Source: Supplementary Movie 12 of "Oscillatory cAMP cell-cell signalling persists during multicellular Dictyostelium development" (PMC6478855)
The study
The authors express a FRET sensor for intracellular cAMP, based on Epac1, in the social amoeba Dictyostelium discoideum. They image it in multicellular stages of development and ask what cAMP does there. In a slug, prestalk cells lie in front and prespore cells behind.

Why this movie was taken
It is a higher-magnification view (20x objective) of a young slug confined to allow longer imaging; the matching figure panel shows the slug tip. The strain is not named for this movie; no mutant or drug is mentioned. Single panel, greyscale FRET ratio (donor/acceptor emission, 465/525 nm): brighter means higher ratio, thus more cAMP. The printed bar runs from 0.5 to 1.4. Stated interval 30 s, total 166 min; the file has 505 frames, which does not fit that duration, so frame times are unsure. No clock or scale bar is visible in the frames supplied. Identification rests on caption and file order.

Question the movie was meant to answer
Does the cAMP signal in the slug change over time, and if so, where and how?

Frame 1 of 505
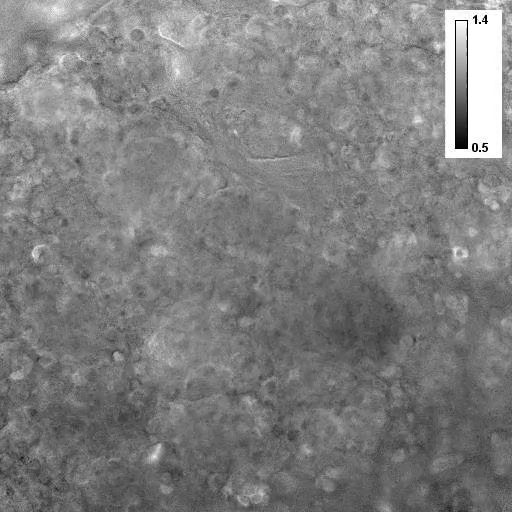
The slug is a collective of amoebae held in a slime sheath, with prestalk cells leading and prespore cells behind. Each cell carries the Epac1 sensor, which opens when it binds cAMP and loses FRET, so a higher donor/acceptor ratio reports more cAMP in the cytosol. During earlier aggregation, as other work shows, secreted cAMP binds the receptor cAR1 on neighbouring cells and activates adenylyl cyclase ACA. Those cells then make and release their own cAMP, while phosphodiesterases clear it and receptors adapt, so the signal travels as waves. Cyclic AMP inside the cell also activates PKA, which drives prespore and stalk differentiation. The movie asks whether slug cells still relay pulses or instead hold cAMP steady, perhaps at different levels by cell type.

At this moment most of the tissue sits at a similar intermediate ratio, with only shallow regional differences and no band of cells rising together. A few scattered single cells or small clusters read higher; they may hold more cAMP, but could also be rounded, dying or weakly expressing cells. Thin paired bright and dark lines are probably edges that shifted between the two channels. The slug's outline and its prestalk–prespore boundary cannot be made out, and one frame cannot separate steady cAMP from a pause between pulses.

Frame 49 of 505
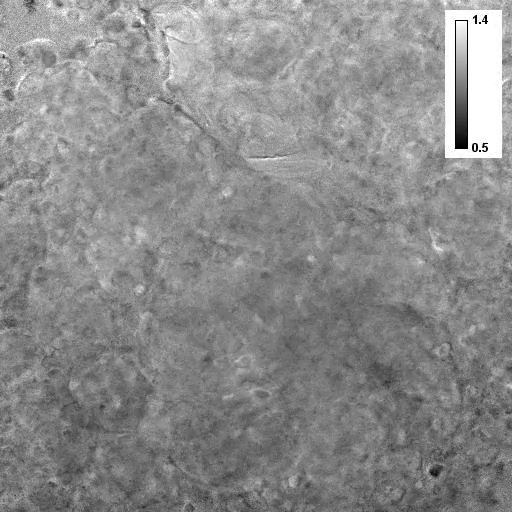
The tissue rearranges while the cAMP level in most of it stays almost steady. No band of raised ratio crosses the main masses. The interval is probably 16–24 minutes (20 s per frame if the stated duration holds, 30 s if the stated interval does), long enough for about three or four of the roughly six-minute relay cycles known from aggregation. One rounded group of cells past the end of the central crease brightens faintly for a few minutes and fades again. This may be a local cAMP transient that recruits no neighbours, although flattening or a focus change could do the same.

The low-ratio patch breaks up slowly, narrowing into streaks between rounded cell masses, while the masses themselves become less distinct. A pulse would rise and recover as it passed. This gradual loss of contrast fits cells moving, mixing and flattening together under confinement, though a slow local rise in cAMP or a focus change could contribute. Isolated bright cells shift or disappear without brightening their neighbours, so they are not visibly starting relay.

To correct the first note, part of the tissue margin is now probably visible as rounded lobes bordering a grainy, apparently cell-free corner. The thin central line stays fixed while cells rearrange, suggesting a crease in the sheath or agar.

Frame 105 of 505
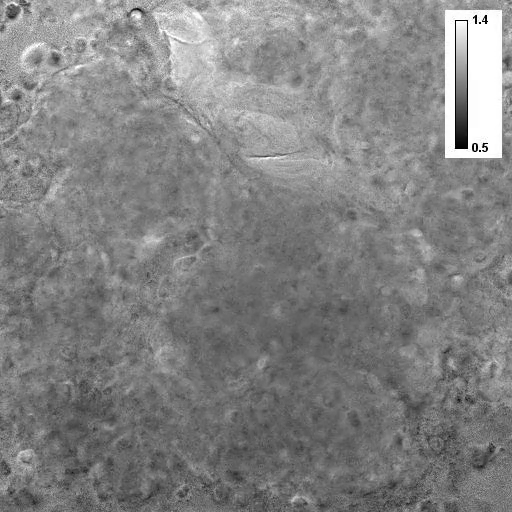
The slug cells draw together into a more compact, smoother mass, and two small groups of them fire brief local cAMP pulses while the main masses stay quiet. In the first half of the interval, roughly 19–28 minutes in all, the rounded group past the end of the crease rises and recovers. Some 5–7 minutes later the small rounded mass above the crease rises as a unit, by about 0.15 in ratio, and then drops sharply within 1–2 minutes. Each group rises and falls together over several minutes, as relay with adaptation would produce, yet no front is seen spreading from either into the central mass. Those neighbours may not yet be excitable or may be poorly coupled.

Meanwhile the tissue's rough, lobed edge retreats from one corner, leaving grainy, largely cell-free ground, and on the opposite side becomes a smoother arc with a few rounded cells outside. Cell–cell adhesion and coordinated motility probably drive this gathering.

The central mass becomes more uniform and slightly lower in ratio, while the strip beside the fixed crease stays higher. That contrast builds gradually, so it is not a pulse; it could be a lasting regional difference, or thin, cell-poor background could raise the ratio there. A low-ratio streak lengthens toward a notch in the retreating edge, so it is probably a cleft between cell masses. Some bright cells persist for many minutes without recruiting neighbours, unlike relay.

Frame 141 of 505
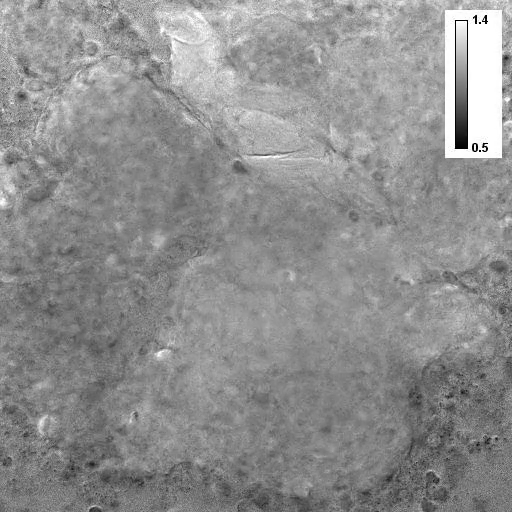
The slug cells are now relaying cAMP on a large scale: a broad rise in ratio starts at one free margin of the central mass and advances inward. Tissue there is low and steady for most of this interval; then a patch of margin brightens, and within about 4–6 minutes the front crosses most of the mass, lifting the ratio by roughly 0.15–0.2 as each part fires. Behind it, the starting margin is already slightly lower again, perhaps as adaptation and phosphodiesterase begin recovery.

The image refocuses shortly before the rise, but the front keeps advancing afterwards past tissue that is still low across the cleft, which argues against a focus or illumination shift. It probably reflects cAR1–ACA relay, and it moves far faster than the cells, which shift only slightly meanwhile. Tissue beyond the crease begins to rise in sequence with it. A persistently bright cell beside the mass recruits no neighbours, so it is not the pacemaker.

To correct the last note, the central low ratio was not a lasting regional level. The unchanged bright crease probably is cell-poor background.

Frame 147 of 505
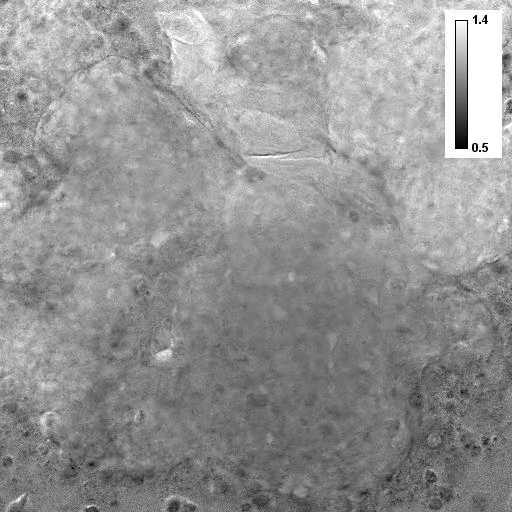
The central mass is now ending its cAMP pulse while neighbouring masses enter theirs. Over roughly 2–3 minutes, the ratio falls first near the free margin where the rise began, and the fall sweeps inward to most of the mass; tissue next to the crease, among the last to rise, is still elevated. This completes a rise and recovery, strengthening the case for relay. Receptor adaptation probably quiets ACA, while phosphodiesterases and secretion clear cAMP.

The mass beyond the crease peaks at the highest tissue ratio, and the one across the cleft also rises. Such opposite, simultaneous changes argue against an illumination or focus shift. Across the cleft, cells on the lower flank rise only a minute or two after the centre's facing edge, and the base of the lobe follows the centre's upper edge in the same way. The pulse therefore keeps its pace from mass to mass, as expected if one relay front passes through all of them. The cleft itself changes little, probably because it holds few cells; cAMP could diffuse across that narrow gap or pass through continuous tissue below it.

A few cells, including a tapered one, stand out as their neighbours fall, perhaps recovering late or expressing the sensor differently.

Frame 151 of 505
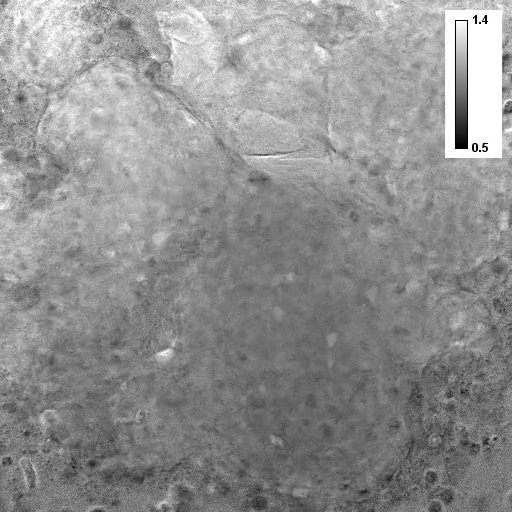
The pulse keeps moving through the tissue: masses that rose late are now recovering while the last ones rise. Over roughly 1.3–2 minutes, the strip of the central mass next to the crease drops to the low ratio of its neighbours, completing recovery there. The mass beyond the crease, near its peak before, also declines, most clearly at its end beside the central mass, so both probably share one advancing refractory zone.

Across the cleft, cAMP falls in the earlier-rising lower flank while it climbs through the rounded lobe from base to tip. Cells in the adjoining mass past that tip and in the small mass above the crease rise too. This shift along the mass, with cells largely in place, fits relay with receptor adaptation and phosphodiesterase clearance behind the front. The timing runs on smoothly from the centre, which favours the masses passing the signal on, though a shared source out of view is not excluded.

The tapered cell and the persistently bright cell stay high, showing again that they do not follow the pulse.

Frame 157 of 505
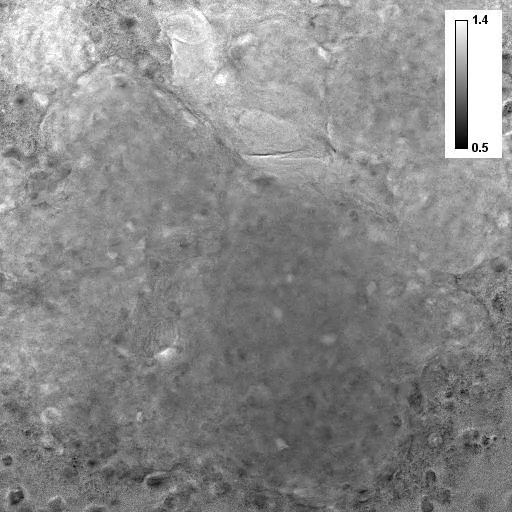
The cAMP pulse now leaves the rounded lobe across the cleft. Over roughly 2–3 minutes, the lobe stays high briefly, then its ratio falls first on the side toward the central mass. The fall sweeps to the tip, leaving only a narrow outer rim elevated. Recovery thus follows the rise toward the tip, as expected if the cells activated first are also the first to adapt and clear cAMP through phosphodiesterase and secretion.

Just past the tip, cells in the adjoining mass climb to the highest tissue ratio and remain there. The grainy gap between the masses stays low, so the signal does not visibly cross; secreted cAMP could diffuse over it, or the masses may connect out of view. The far part of the mass beyond the crease also continues to recover.

The central mass stays low with no second pulse visible. Its tapered cell rounds up and stands out less, which could be late recovery or a change in orientation, while the persistently bright cell remains high.

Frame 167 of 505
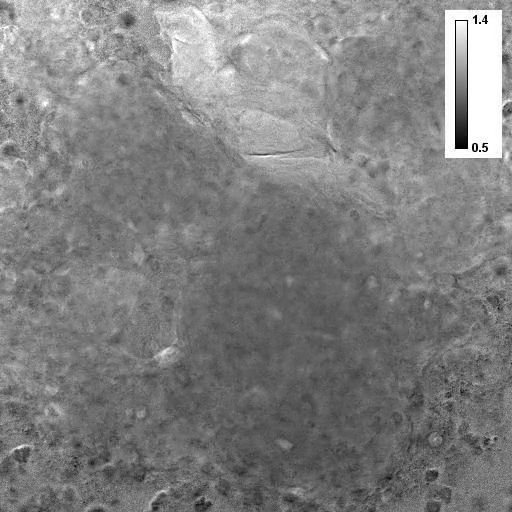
The cAMP pulse is dying out in the last masses it reached. Over roughly 3.3–5 minutes, the mass beyond the lobe's tip stays high at first, then drops to an intermediate ratio, while the lobe loses most of its elevated rim and approaches the low level of the central mass. So the cells that rose last also recover last, as expected if each patch runs through its own ACA activation, receptor adaptation and cAMP clearance. The mass beyond the crease sinks further too.

The central mass stays low about 8.5–13 minutes after its pulse was in progress, with no new rise. Its next pulse is thus already slower than a typical six-minute aggregation cycle. Its cells may be able to respond again but lack a trigger, or may still be refractory; the frames cannot tell.

Tissue around the persistently bright cell keeps a slightly higher ratio, without a moving front. The small area above the crease also remains bright; cell-poor background may contribute, so it may not be cells still signalling.

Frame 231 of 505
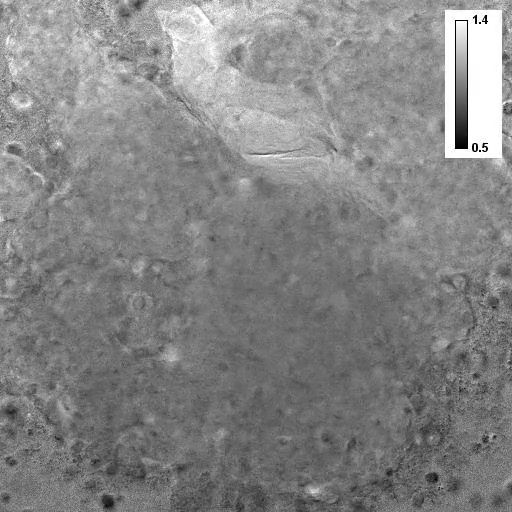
Most of the tissue is now between pulses, but cells around the lobe's tip fire on their own. Over roughly 21–32 minutes the central mass and the mass beyond the crease hold cAMP near baseline and no strong front crosses them. Meanwhile the flank below the lobe brightens faintly and fades, the mass past the tip rises and partly recovers, and late in the interval the lobe's tip climbs by about 0.13 in ratio while its middle and base stay low. These rises follow one another along the outer side, so they could be a weak wave or separate local firings.

The central mass has been quiet for about 28–42 minutes, so its relay is episodic rather than running at the six-minute aggregation rhythm. Adaptation usually wears off within minutes, and active tip cells do not draw it in, so a missing trigger or weak coupling is the likelier limit.

The rounded patch above the crease falls early to the level of its neighbours, probably the last cells to recover. The angular patch beside it stays bright, supporting cell-poor background there.

Elsewhere the central mass creeps upward and regional contrast fades. Basal cAMP may be recovering, though sensor bleaching or thickness changes could contribute. The persistently bright cell still recruits no neighbours. The lower tissue margin draws inward, leaving more cell-free ground, so compaction continues.

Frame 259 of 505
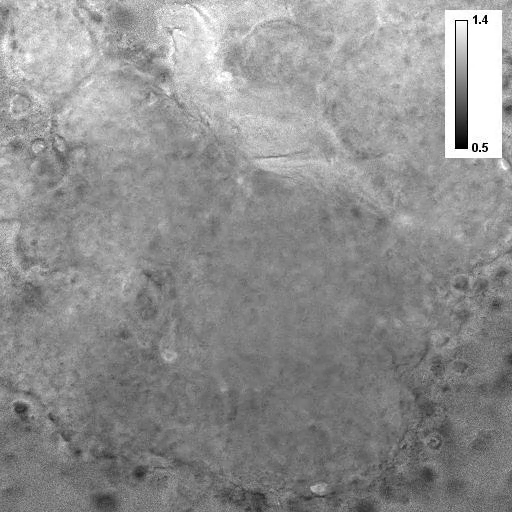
The lobe's cells are probably entering a second large cAMP rise, roughly 43–65 minutes after the first pulse entered the central mass. Early in this 9–14-minute interval the lobe's tip falls back from its local rise, while most other tissue only creeps upward. In the last 3–5 minutes the mass past the tip and then the tip itself brighten clearly, followed by the lobe's outer flank, while most of the central mass rises only slightly.

The cell-free ground does not rise with them, so a uniform brightening of the image is unlikely to be the whole cause. A sudden sharpening of cell edges early on is a refocus, but the clearest rise comes much later. Cells past the tip rise before the tip itself, the reverse of the first pulse's order, which suggests a different starting site. Without any recovery yet, though, a gradual local rise in basal cAMP remains possible. Tissue beyond the crease also rises.

The tip fires again only about 11–16 minutes after its own last local peak, far sooner than the centre, so its cells may be the more excitable ones or lie nearer a source.

The persistently bright cell again recruits no neighbours. The lower margin now forms a smoother arc, through compaction, refocusing or both.

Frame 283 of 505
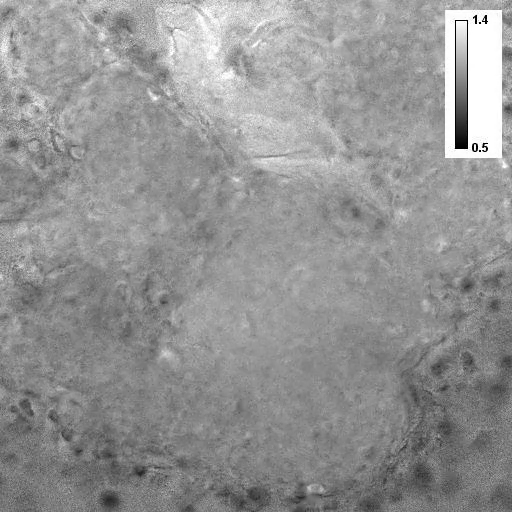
The lobe fires two cAMP pulses in quick succession, both from tip to base, the reverse of its first, and then the central mass begins its own second pulse. Over roughly 8–12 minutes, the raised ratio spreads from the lobe's tip to its base, dips, and rises again from the tip only about 4–5.5 minutes later. The second front reaches the base while the tip recovers, and the lobe then falls. This rise and recovery settles the last note's doubt: these are pulses, not a gradual increase in basal cAMP. The large mass beyond the crease also fires twice, nearly in step with the lobe, perhaps through a shared or unseen trigger.

The central mass takes part only at the end, and not by spread from the adjoining lobe. Its lower free margin rises first and its tissue by the crease last, 2.5–4 minutes later, so the front runs toward the lobe. The first lobe pulse left the centre with only a small rise. Weak coupling across the old cleft, or a higher threshold, could explain that, while the margin serves as the centre's entry point again.

Central pulses are thus roughly 47–71 minutes apart, much slower than aggregation pulses, whereas the lobe's pair comes close to the aggregation rhythm. The lobe's reversed route suggests a shifting initiation site rather than one fixed pacemaker. The persistently bright cell did not start either rise.

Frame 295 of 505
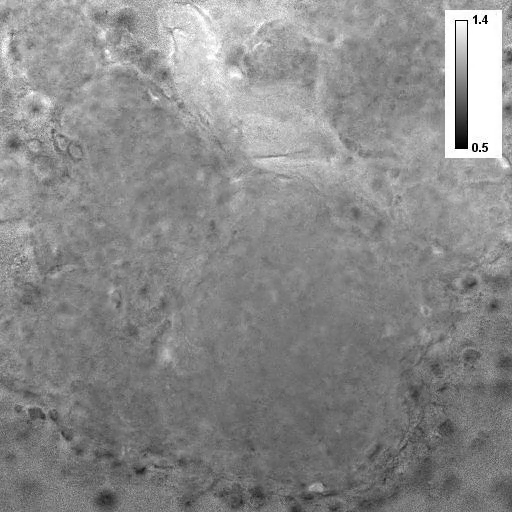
The central mass now ends its second cAMP pulse, and within about 4–6 minutes most of its cells fall back to a lower ratio. Cells near the free lower margin pass their peak first and those beside the crease last, though by the middle of the fall the whole mass recovers almost together. Receptor adaptation of ACA and phosphodiesterase clearance probably act behind the front again, with the clearance now spread broadly through the mass; opposite changes in neighbouring cells argue against an illumination change. Tissue by the crease shows a small second rise before it sinks, which may be a weak echo.

Meanwhile cells flanking the central mass rise as it recovers: those beyond the persistently bright cell modestly, and those past the end of the crease more clearly, dimming slightly by the end. The signal thus probably passes outward into excitable neighbours. The large mass beyond the crease and the small one above it sink further.

The peak's path from free margin to crease repeats that of the first pulse, so this margin is probably a recurring entry point for the centre.

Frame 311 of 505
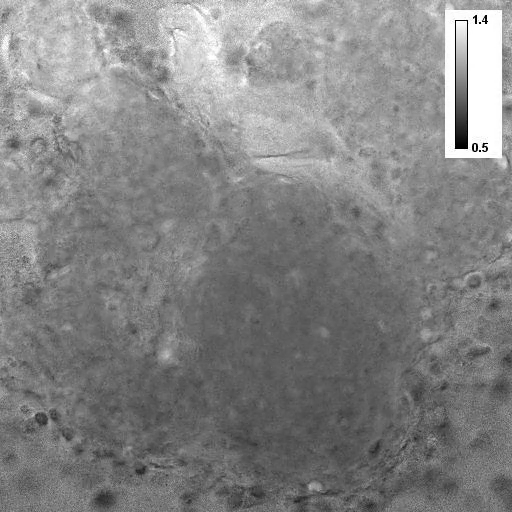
The slug cells complete the central mass's second cAMP pulse while a new rise begins at the opposite end of the tissue. Over roughly 5–8 minutes the central mass sinks further, so its recovery was not finished in the last note. Its whole interior reaches a low ratio, as clearance outpaces synthesis. Cells past the end of the crease rose later and now decline too, confirming a transient there. A band next to the persistently bright cell stays raised, either recovering late or differing in baseline.

In the last few minutes the mass past the lobe's tip brightens and the tip itself begins to follow, while the mass beyond the crease also climbs. The falling central mass argues against a uniform brightness change. If this becomes another pulse, it starts about 11–17 minutes after the tip's last peak. The tip side may then be a recurring source, and the mass beyond the crease rises with it once more, though the two separate rises could have independent or unseen sources.

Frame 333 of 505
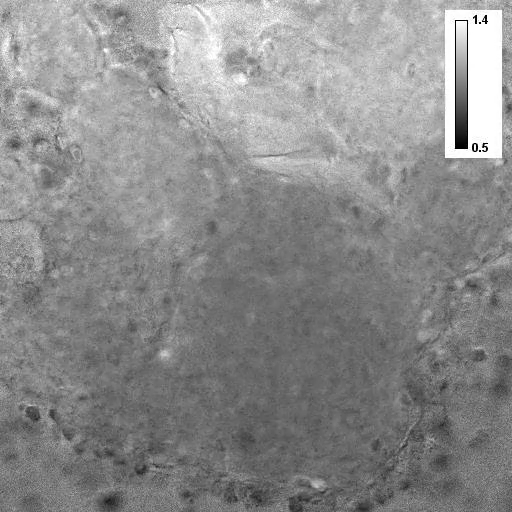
The lobe's cells are relaying their next cAMP pulse, the fourth by my count, and it again runs from tip to base. Over roughly 7–11 minutes, cells at the tip rise first. The high-ratio zone then moves down the lobe toward its base, while the tip begins to dim. This front confirms the pulse suspected in the last note and makes the tip side a more convincing recurring entry point, though the initiating cells may lie beyond it. It comes about 17–25 minutes after the lobe's last pulse, much longer than the gap inside that earlier pair.

The large mass beyond the crease also climbs to a high ratio, its far part first, while cells past the end of the crease stay low. Those cells fired late in the central mass's last pulse, so they may still be refractory, or the front has not reached them.

The central mass creeps up without a clear front, although the neighbouring lobe is active. It may again be weakly coupled or have a higher threshold, or still be recovering responsiveness; its small rise could simply be returning basal cAMP. So far the lobe has fired again sooner than the centre.

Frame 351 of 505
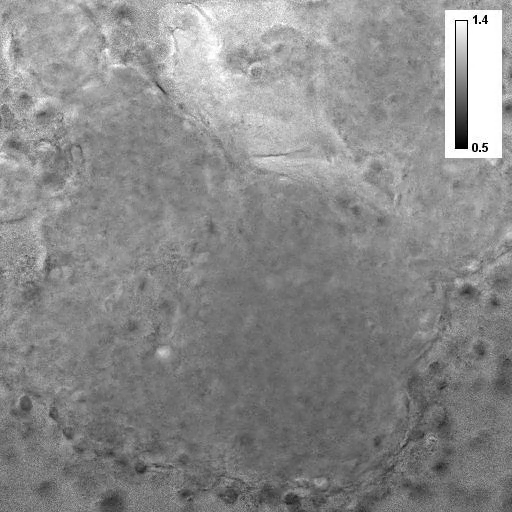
The lobe and the large mass beyond the crease now end their cAMP pulse together, while cells past the crease's end climb slowly instead. Over roughly 6–9 minutes, the sharp border between that high mass and the low cells beside it softens early on, and the contrast then partly reverses. The large mass falls, after its edge near those cells has fired last, as expected when adaptation and clearance follow a front. The cells past the crease's end, however, were already creeping up before that front arrived and do not jump with it. So this is not clearly relay from the neighbouring mass; it may be recovery of basal cAMP after their own last pulse, or a weak response on top of it. They may still be refractory, or poorly coupled.

The lobe also recovers, lowest toward its tip half, after a faint second rise through its middle and base that could be a weak follow-up pulse. Tissue around its base stays moderately raised.

The central mass still only creeps upward, roughly 22–34 minutes after its second pulse peaked. With active cells on both flanks, a missing trigger alone seems less likely; weak coupling, a high threshold or incomplete recovery could hold it back.

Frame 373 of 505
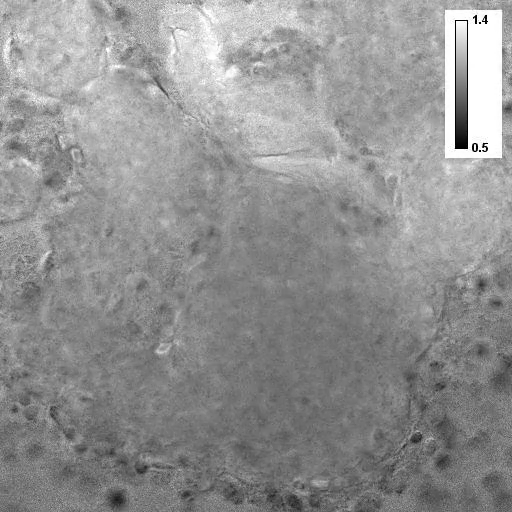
The slug cells start cAMP rises at two sites: the lobe's tip side and the cells past the crease's end. In the lobe, the tissue past the tip and the tip itself brighten about midway through this 7–11-minute interval, and the raised zone then spreads toward mid-lobe while the base lags. Most of the central mass rises far less, so this is probably relay, the lobe's fifth pulse, though recovery is not yet visible. It follows the fourth by roughly 17–26 minutes, similar to the previous long gap.

Cells past the crease's end quicken their slow climb and become among the highest tissue. Late in the interval the edge of the large mass facing them begins to rise while its far part is still low. That suggests a front now starting among these cells and entering the large mass, the reverse of the far-to-near order in its last pulse. So this mass, too, seems to lack one fixed entry point.

The central mass rises only modestly, most along the flank facing those high cells. That could be the signal beginning to enter, or basal cAMP still creeping up. The persistently bright cell loses its uniform brightness and looks more outlined, through a shape or focus change; it is not the source of either rise.

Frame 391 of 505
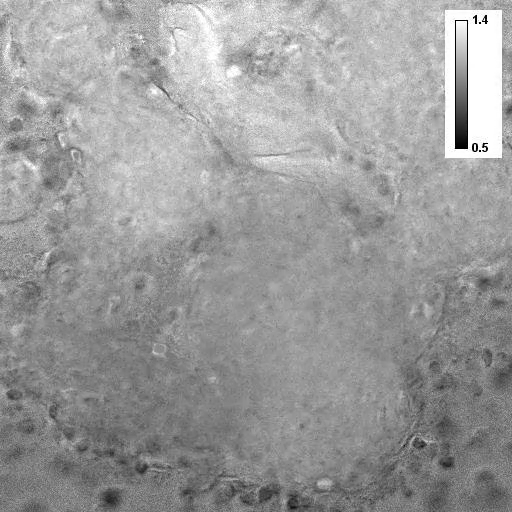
The slug cells finish the fifth cAMP pulse in the lobe and start a sixth, while the central mass probably begins its third. Over roughly 6–9 minutes, the lobe's high zone runs from tip to base and briefly into tissue below. The tip dims behind it, then the lobe rises again from the tip side toward the base. These two rises come only about 5–7 minutes apart, near the 5.6-minute aggregation rhythm (PMC6345914), much like the lobe's earlier close pair. The lobe thus seems to fire in short bursts separated by longer gaps, perhaps because a source repeats briefly or its cells recover from adaptation quickly but then tire.

In the central mass, the flank facing the cells past the crease's end peaks early without a front crossing the interior. The mass then rises more clearly near its lower free margin, as in its first two pulses. Tissue around the formerly bright cell falls meanwhile, leaving a visible border between the two, so uniform brightening is unlikely. If this is a pulse, it begins roughly 36–54 minutes after the centre's last. Active flanks do not seem to set its timing alone; the margin may be a separate entry point.

Beyond the crease, the large mass rises from its near edge to its far part as the cells past the crease's end dim, so the front has moved on into it.

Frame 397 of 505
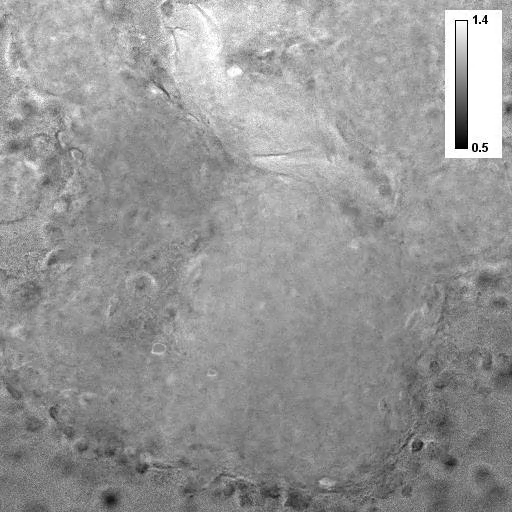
The central mass is now clearly relaying its third cAMP pulse, while the lobe ends its sixth. Over roughly 2–3 minutes, the raised ratio spreads from the lower free margin through the central cells to the crease. The margin then dims slightly as the upper part stays high. This front settles the last note's doubt and makes the margin a recurring entry point for all three central pulses so far.

In the lobe, cAMP first holds high toward the base, then falls from the tip down, fastest in the last minute or two. Opposite changes in neighbouring masses rule out a uniform brightness shift. The lobe ends as a low area sharply bordering the raised centre, and the central front does not re-enter it. Its cells have just fired, so adapted receptors and quieted ACA probably make them refractory, though weak coupling could also block passage.

Tissue around the formerly bright cell rises after the centre, erasing their border, so the pulse probably spreads outward there.

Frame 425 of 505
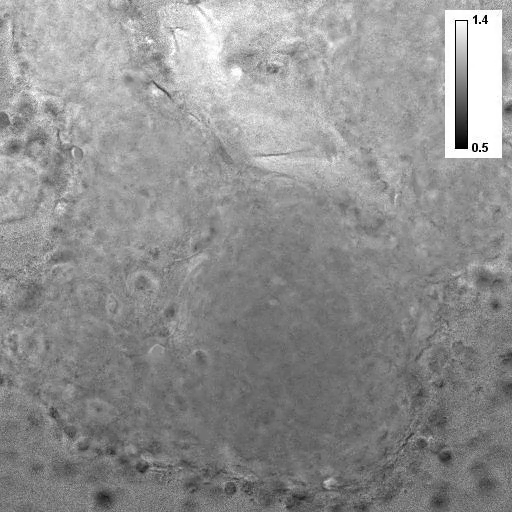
The slug's two masses swap states. The central mass ends its third cAMP pulse while the lobe fires a seventh time. Over roughly 9–14 minutes, the central cells fall a little and then hold a raised plateau, before dropping mainly in the second half. The interior and the side toward the lower free margin sink furthest, while tissue by the crease and along the lobe border stays somewhat higher. This plateau makes recovery slower than after the first pulse, so ACA may keep some activity for a while before adaptation and phosphodiesterase win.

The lobe begins low. By mid-interval its tip side has risen and only the base by the crease remains low, and then that fills in too. The rise therefore comes from the tip side, not from the adjoining centre, roughly 8–12 minutes after the sixth. The mass beyond the crease fires at nearly the same time. By the end the lobe's tip is rising once more, so an eighth pulse may be starting.

The base stayed low beside an active centre until the tip-side rise reached it. That favours weak coupling across the border over refractoriness alone, which I stressed last time, though the base also fired last and may have recovered last. The lobe probably keeps its own faster rhythm.

